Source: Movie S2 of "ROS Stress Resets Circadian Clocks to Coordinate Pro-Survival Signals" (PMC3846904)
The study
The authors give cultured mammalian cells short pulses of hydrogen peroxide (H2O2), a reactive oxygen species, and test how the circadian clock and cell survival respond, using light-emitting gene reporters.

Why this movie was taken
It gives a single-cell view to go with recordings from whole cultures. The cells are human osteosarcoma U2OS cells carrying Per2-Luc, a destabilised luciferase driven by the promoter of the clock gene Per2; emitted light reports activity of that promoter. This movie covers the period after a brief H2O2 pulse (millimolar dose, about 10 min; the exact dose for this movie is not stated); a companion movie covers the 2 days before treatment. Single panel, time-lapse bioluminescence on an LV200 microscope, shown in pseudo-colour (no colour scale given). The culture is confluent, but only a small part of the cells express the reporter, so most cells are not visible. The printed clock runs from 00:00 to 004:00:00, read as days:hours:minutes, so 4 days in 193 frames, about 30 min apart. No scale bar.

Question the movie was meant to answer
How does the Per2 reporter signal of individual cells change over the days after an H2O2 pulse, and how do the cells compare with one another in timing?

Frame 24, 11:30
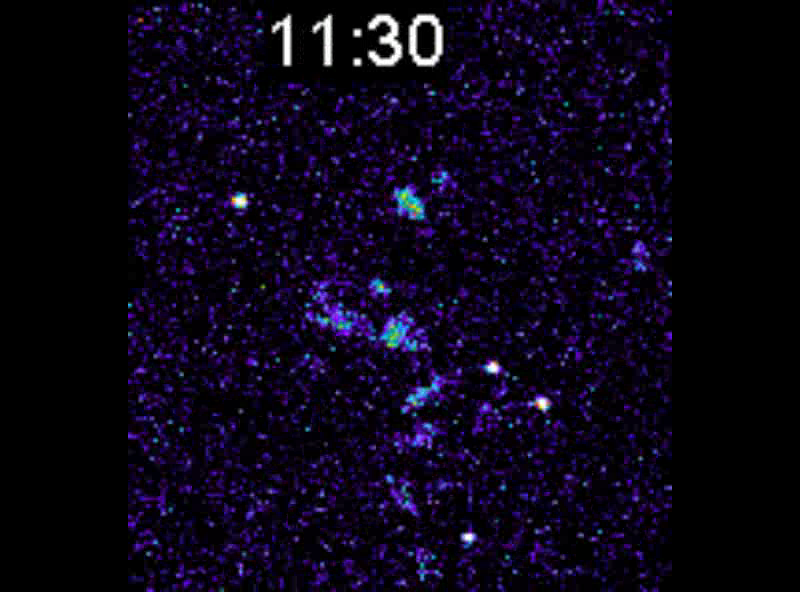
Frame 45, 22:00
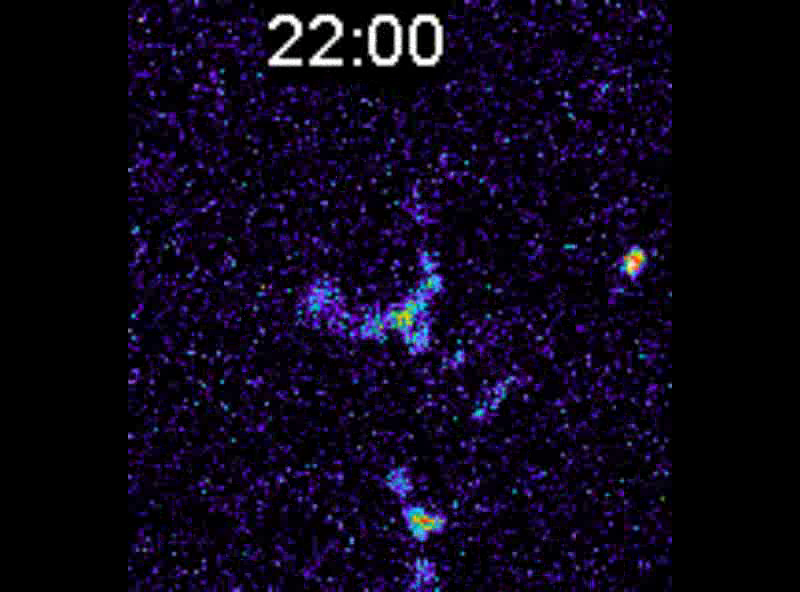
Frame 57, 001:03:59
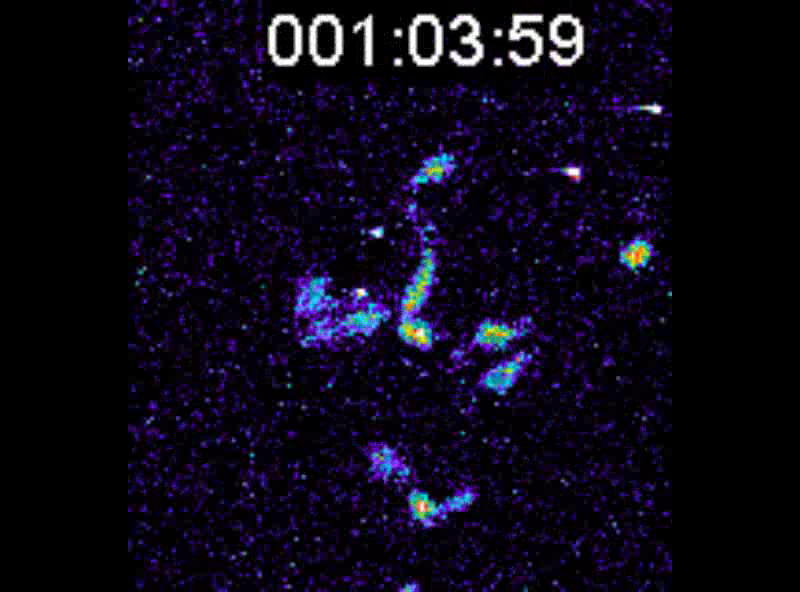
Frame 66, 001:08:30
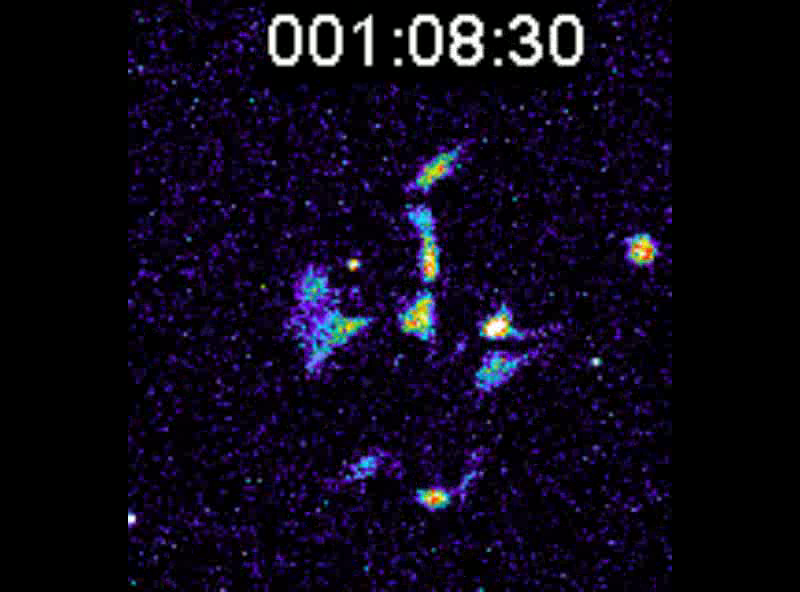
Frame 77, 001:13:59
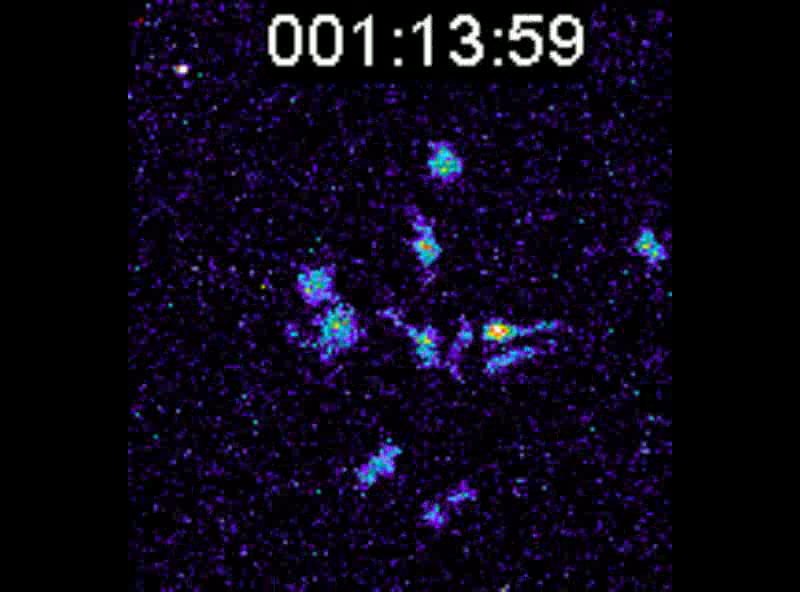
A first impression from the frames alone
Per2 rises start many hours apart, yet most crests fall close together. Seen: the central, lower and side cells begin recovering at about 12:00 to 15:00, the cells below the centre and the topmost cell at about 21:00 to 26:00, and the slowest body at about 28:00 or later. Most cells still crest near 30:00 to 33:00, with a few later. Established: a simple instantaneous phase reset should give similar spreads for onset and crest if all cells share one waveform. Inference: late cells may rise faster, so that alignment tightens during the first cycle through a slow shared signal (stress recovery, medium factor) or a phase-dependent transient. The alternative is that weak cells cross the detection threshold late, which would widen onset times artificially.

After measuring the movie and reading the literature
Staggered Per2 recovery, closer crests, then scatter
After a brief peroxide pulse, ten tracked human cell bodies in one movie restarted their Per2 clock-gene signal up to about eight hours apart, yet nine of the ten peaked within three and a half hours of each other, because four early ones slowed on the way up; peaks scattered again in the next cycle.

After a peroxide pulse the Per2 reporter surges, falls and returns as a first circadian hump. The first reader saw recoveries starting hours apart but crests close together. This is partly right, and the weak point comes first: across all ten tracked bodies, the spread at half-rise (2.7 h) and at crest (2.3 h) does not differ. It differs only when one irregular body that peaks at 38 h is set aside. That choice was made after seeing the data.

For the other nine, half-rise runs from 20.7 to 28.2 h and crest from 29.5 to 33 h, with spreads of 2.8 and 1.1 h (1.6 h by peak centre). Removing any second body keeps this, as does omitting gain correction. With the seven better-separated bodies it is borderline. Moving and resizing the apertures changed little in six of seven bodies tested; the central one is sensitive.

What is seen in the waveforms is clearer. Four of ten bodies (side, centre, bottom, lower right) rise early and then slow strongly, three at about 25 h and one at 27-28 h; five rise later and more steadily to the same hump. Late bodies do rise faster, as the reader inferred. Simulated cells with one shared waveform and variable surge tails never gave the observed ratios, even when the most favourable body was dropped from each set. Low amplitude does not explain late half-rise. The groups were sorted on half-rise, so their separation is partly by construction.

The inference that phase alignment tightens through a slow shared signal is not supported. Early risers still crest earlier. The spread reopens during the fall. In the next cycle the side, top and left bodies, which all crested at 32 h, crest at about 66.5, 58 and 57 h. A single shared event near 30 h is not excluded, and display scaling may sharpen the crests. What causes the slowing is untested.

The paper plots about six cells from this experiment in Figure S2C and calls them synchronized. By eye those crests span about 24-36 h, wider than mine, which counts against tight crests. I found no onset-versus-crest comparison in the passages read. Independent fibroblast clocks drifting apart is known (PMC3315561). What remains new is small: a slowed rise in four of ten bodies, in one movie without a replicate.

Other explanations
1. Chance, small sample or tracking error: all-ten SD ratio is about 1 and depends on LL; seven-body test is borderline. Against: removing any second body keeps the nine-body result, and aperture jitter changes little except in D. About 0.25.
2. Display artefact aligns crests (automatic scaling, white clipping, shared dip near 29-31 h). For: normalised totals still correlate with gain (-0.66), so normalisation overcorrects; crest alignment has no gain-independent test. Against: same result without normalisation; half-rise order shows in gain-independent shares for D, S, B, RL (maxima 16.5-24.5 h) versus T, L, RU, UC (35.5-39.5 h); Y is out of line at 14 h. About 0.2.
3. Surge tail masks onset. For: late-group surge peaks and decays about 2 h later. Against: late-group signal is flat from 16 to 20 h; half-rise unrelated to surge size (rho -0.07); simulated tails do not reproduce it. About 0.1.
4. Slow shared signal tightens phase. For: nine crests within 3.5 h. Against: scatter in cycle 2; early cells still crest earlier. A one-off shared event near 30 h without lasting lock is not excluded. About 0.1.
5. Weak cells cross a threshold late. Against: own-trough-and-crest scaling; half-rise unrelated to amplitude (rho 0.16, p=0.68, n=9). About 0.05.
These overlap and need not sum to one.

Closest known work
Nearest: PMC3315561 (opened, passages): 80 primary fibroblasts, PER2::LUC; no coupling between cells, within-cell cycle SD 1.96 h, between-cell period SD 0.77 h, slight initial phase clustering that is lost. Same: independent noisy clocks that scatter after a reset. Differs: no peroxide pulse; no first-rise analysis seen. Left as new: only the slowing part-way up in 4 of 10 bodies and the narrower crest than half-rise in 9 of 10.
PMC3846904 (source, opened): same movie, single cells plotted, synchronization claimed.
PMC8501123 Circa-SCOPE (opened, passages): single-cell resetting; dispersion grows with time after cue; fit window after the cue skips the first rise.
PMC10192398 (opened, passages): resetting of desynchronised cells; no onset-versus-crest measure in passages read.
PMC3168500 (opened, passages): heat-shock pulse, acute Per2 rise then peaks near 30 and 54 h; whole culture.
PMC4913324 (opened, passages): peroxide phase shifts in MEFs; whole culture in vitro.
PMC2776301 (opened, passages): single-cell noise models.

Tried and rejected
A first data-driven colour table came out disordered and was replaced. Cosine-plus-decay fits were poor (R2 0.21-0.95; decay constant at its lower bound in 8 of 10), so their phase SD (1.8-1.9 h), which would be a whole-rise phase estimate as the reader proposed, is not used. Amplitude, surge size and their ratio do not predict late rise. Half-rise does not significantly predict 70% fall (rho 0.39, p=0.30). Pre-pulse phase from S1 could not be resolved; side trace went negative. The automatic second-cycle maximum for S was the window edge (45.5 h); re-measured at 66.5-67 h. Second-cycle bodies B (76.5 h) and Q were left out of the spread for unclear identity; including B would widen it. LL's half-rise is unstable: 25.7 h normalised, 33.5 h without normalisation. Raw unscaled data, a medium-change control and many cells, as the reader proposed, are not available.

